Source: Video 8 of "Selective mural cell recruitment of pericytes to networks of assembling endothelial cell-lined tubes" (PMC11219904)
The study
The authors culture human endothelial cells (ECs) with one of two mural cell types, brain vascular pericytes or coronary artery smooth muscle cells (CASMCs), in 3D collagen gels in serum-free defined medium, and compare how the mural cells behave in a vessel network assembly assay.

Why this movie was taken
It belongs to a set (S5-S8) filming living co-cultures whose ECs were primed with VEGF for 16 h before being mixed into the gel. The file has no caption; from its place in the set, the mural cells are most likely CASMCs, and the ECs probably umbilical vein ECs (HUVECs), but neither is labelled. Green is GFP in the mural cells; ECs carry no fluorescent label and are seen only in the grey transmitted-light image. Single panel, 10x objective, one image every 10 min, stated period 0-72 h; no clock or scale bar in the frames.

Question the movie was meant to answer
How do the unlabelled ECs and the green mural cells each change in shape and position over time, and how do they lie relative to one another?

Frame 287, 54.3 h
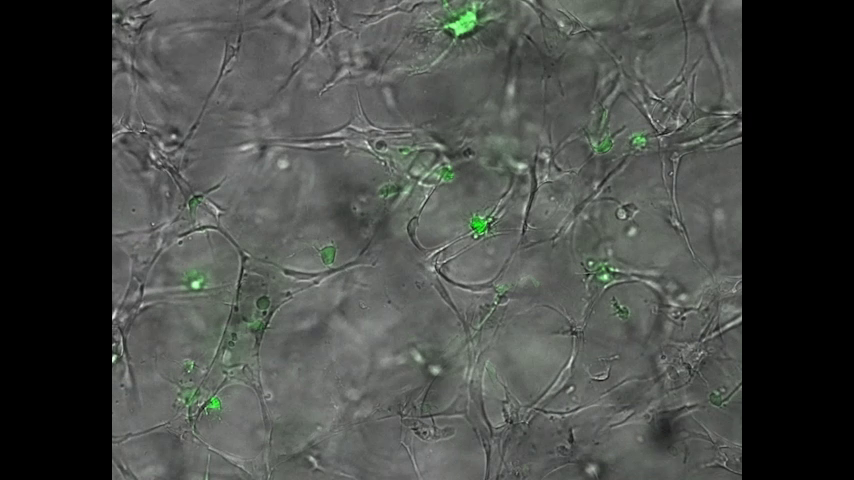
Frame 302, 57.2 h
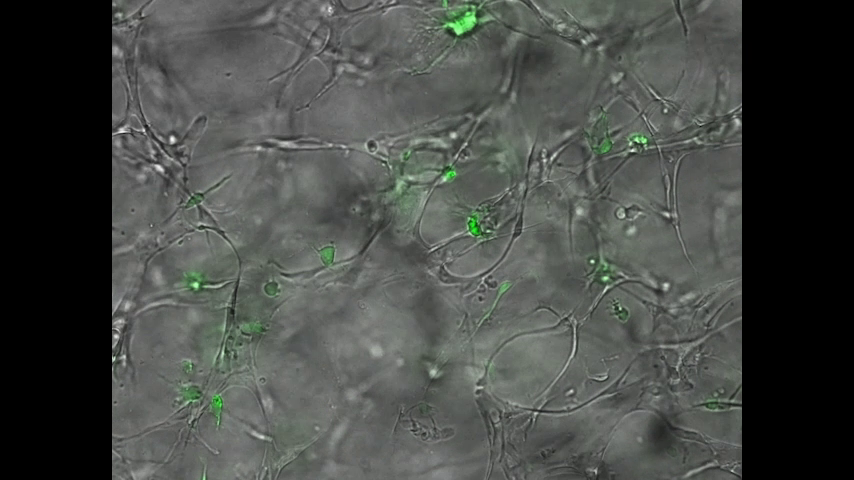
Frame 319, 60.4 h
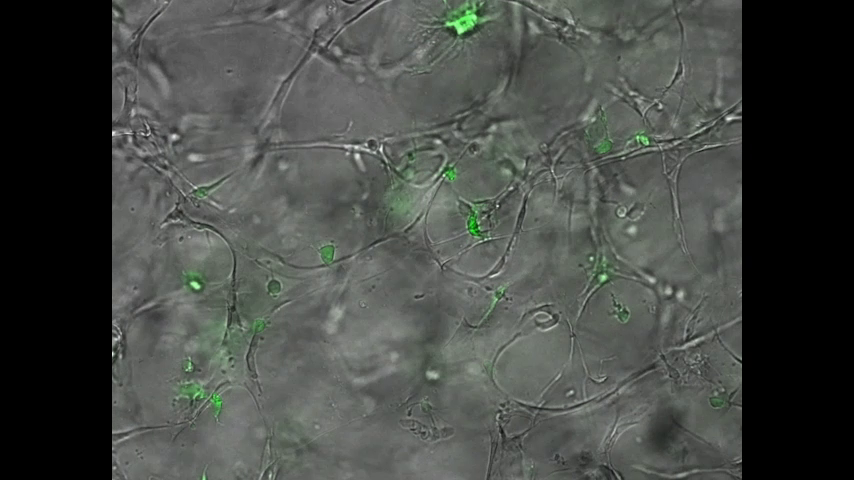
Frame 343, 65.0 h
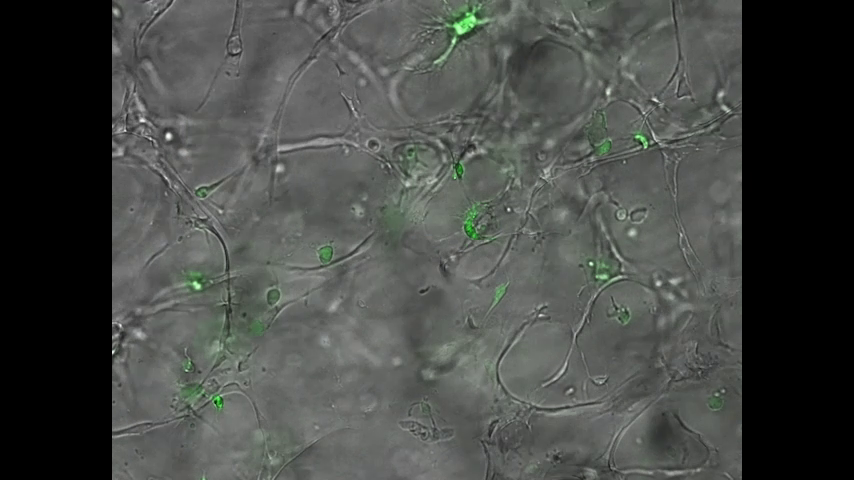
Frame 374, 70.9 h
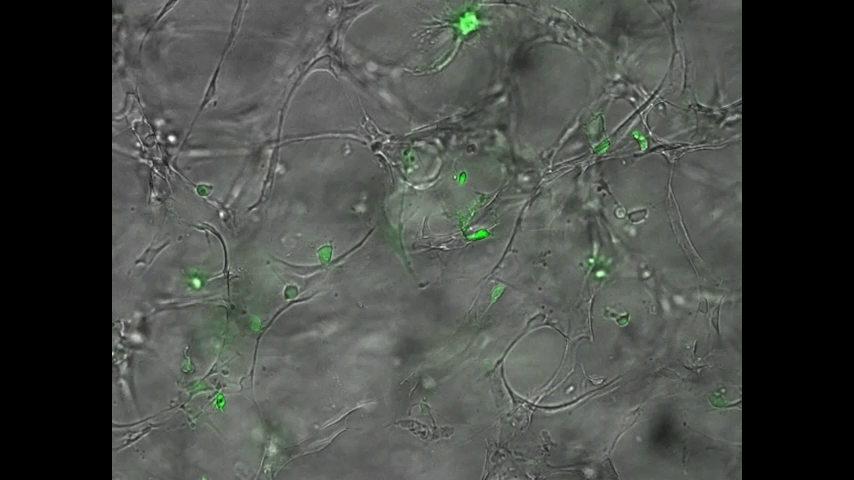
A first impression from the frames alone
A mural cell curls around a round body, then opens onto EC strands with a bright foot and a granular arm. Seen: the compact spiky cell becomes a crescent by about 57 h around a rounded, unlabelled, refractile profile, sharpest near 63.6 h. The crescent opens by about 66-68 h as a foot extends along EC strands. By 70-72 h the foot is compact and bright, while the old arm is faint and granular. Inference: options are engulfment of a dying EC, a giant vacuole that then collapses, or polarised transfer of the cell body with the rear left behind. The sequence is unusual because apparent fragmentation and new alignment with ECs happen in the same cell.

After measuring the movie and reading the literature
Muscle cell cups a round space, then relocates
One green mural cell (probably arterial smooth muscle) becomes a crescent around an unlabelled round body and then shows most of its bright signal on a nearby endothelial strand; what the round body is, and what drives the change, the movie cannot tell.

What cannot be settled comes first. Naming the round body needs an EC label, depth, nuclear and membrane labels and a death reporter; the movie has none. The one decisive test I could run, following a pocket wall between two episodes, failed at f165-318.

The shape change is real, in 1 of 41 mural-cell positions tiled over five movies. A compact spiky cell becomes a crescent at about f296-302 (axis ratio 1.24 at f289, 2.01 at f301, 2.52 at f337) around an unlabelled round profile, sharpest at f327-340. From f338 a foot extends along an endothelial (EC) strand; its box holds 14% of the green at f280 and 59% at f380. Total green falls 13%, but it fluctuates widely and four other cells change by -24 to +31%, so only a large loss is excluded.

The first reader missed an earlier event: at f127-161 the same cell caps a smooth, clear, thin-walled cavity. Weak far-side green lies at x=492-498 then, and at 492-500 at f319-380. This suggests one long-lived pocket. Against it, the wall is not continuous, the two centres differ by about 7 px, and green processes reached the same x from the start.

Partial likenesses were seen at 4 of 41 positions. A neighbour in this movie sits at one end of a faint-walled pocket; in Video 3 a green mass, possibly two cells, is parted by an expanding round profile; in Video 4 a half-moon cell borders a clear bubble. Video 7 has one ambiguous out-of-focus cup.

I favour displacement: ECs enter or widen a pocket and press the cell to its wall (40%). EC identity and pushing are untested. A giant vacuole or bleb of the mural cell (25%) fits the smooth bubbles and the raised interior green at f300-338. Engulfed EC debris (18%) fits the arriving beads and the ring. Death (10%) and overlap in depth (7%) remain.

The paper describes only little CASMC responsiveness in S5-S8; Figure 4 plots about 4% recruited. Its rule demands an elongated body mostly on the tube. This cell ends compact, so it does not contradict that result. Figures 1-3 and 5-8 were not opened. The nearest known form I opened is peg-and-socket contact by EM; what is left as new is a single live sequence, of modest interest.

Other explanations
Mural cell's own giant vacuole or bleb that collapses, about 25%. For: smooth clear bubbles here (f127-161) and in Video 4 (f270-290) that fade; weak far-side green; interior green above background at f300-338 (12-22 against 6-9), gone by f362 (5.4 against 6.2), as thin cell layers over a vacuole could give. Against: late profile is textured, with strands crossing it.
Engulfment of a dying EC or debris, about 18%. For: beads reach the cell f198-276; ring with dark centre; weak green near it f336-346; the raised interior green. Against: no intact cell seen entering; the space opens rather than being absorbed; far-side green is weak (15-20 against 100-200 in the crescent). Halo or compression could make the weak green.
Death of the mural cell, about 10%. For: granular arm, compact bright end. Against: no large loss of green, foot extends; but no viability marker or later frames, and reference cells vary by -24 to +31%.
Overlap at different depths as the whole story, about 7%. Against: the crescent edge follows the round outline at f327-340.

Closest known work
PMC12860123 (opened, passages), nearest known form: peg-and-socket contacts, less often an EC protruding into a pericyte invagination, by EM in mouse retina. Same possible topology; here the space is cell-sized and live, and the EC identity is unproved.
PMC11219904 (source, opened): same movie; does not report this behaviour.
PMC9944300 (opened, passages): inverse blebs/giant vacuoles in ECs, minutes not hours.
PMC12428674 (opened, passages): review of dead mural-cell clearance; ECs as candidate eaters, the reverse direction.
PMC5539175 (search opening only): smooth muscle cells take up red cells.
PMC11473597, PMC9441561 (search openings only): migrasomes/retraction fibres; EC-pericyte co-assembly.
Left as new: one live sequence of cupping followed by a signal shift onto an EC strand; no match in my searches, which see only titles and abstracts.

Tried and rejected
Full enclosure by green: dominated by the crescent, weak far-side peak, no closed bright rim. Continuous far wall at f165-318: not found. Grey texture to date loss of the round body: noisy, 16.6-20 at f340-350 but back to 28-29 by f376-378, so not used. 'Green conserved like a reference cell' from my first draft: dropped, because four references range -24% to +31%. 'No match in Video 7': softened, because of an out-of-focus cup. One drift template failed with zero scores; first script ran out of memory. Literature searches gave no match.

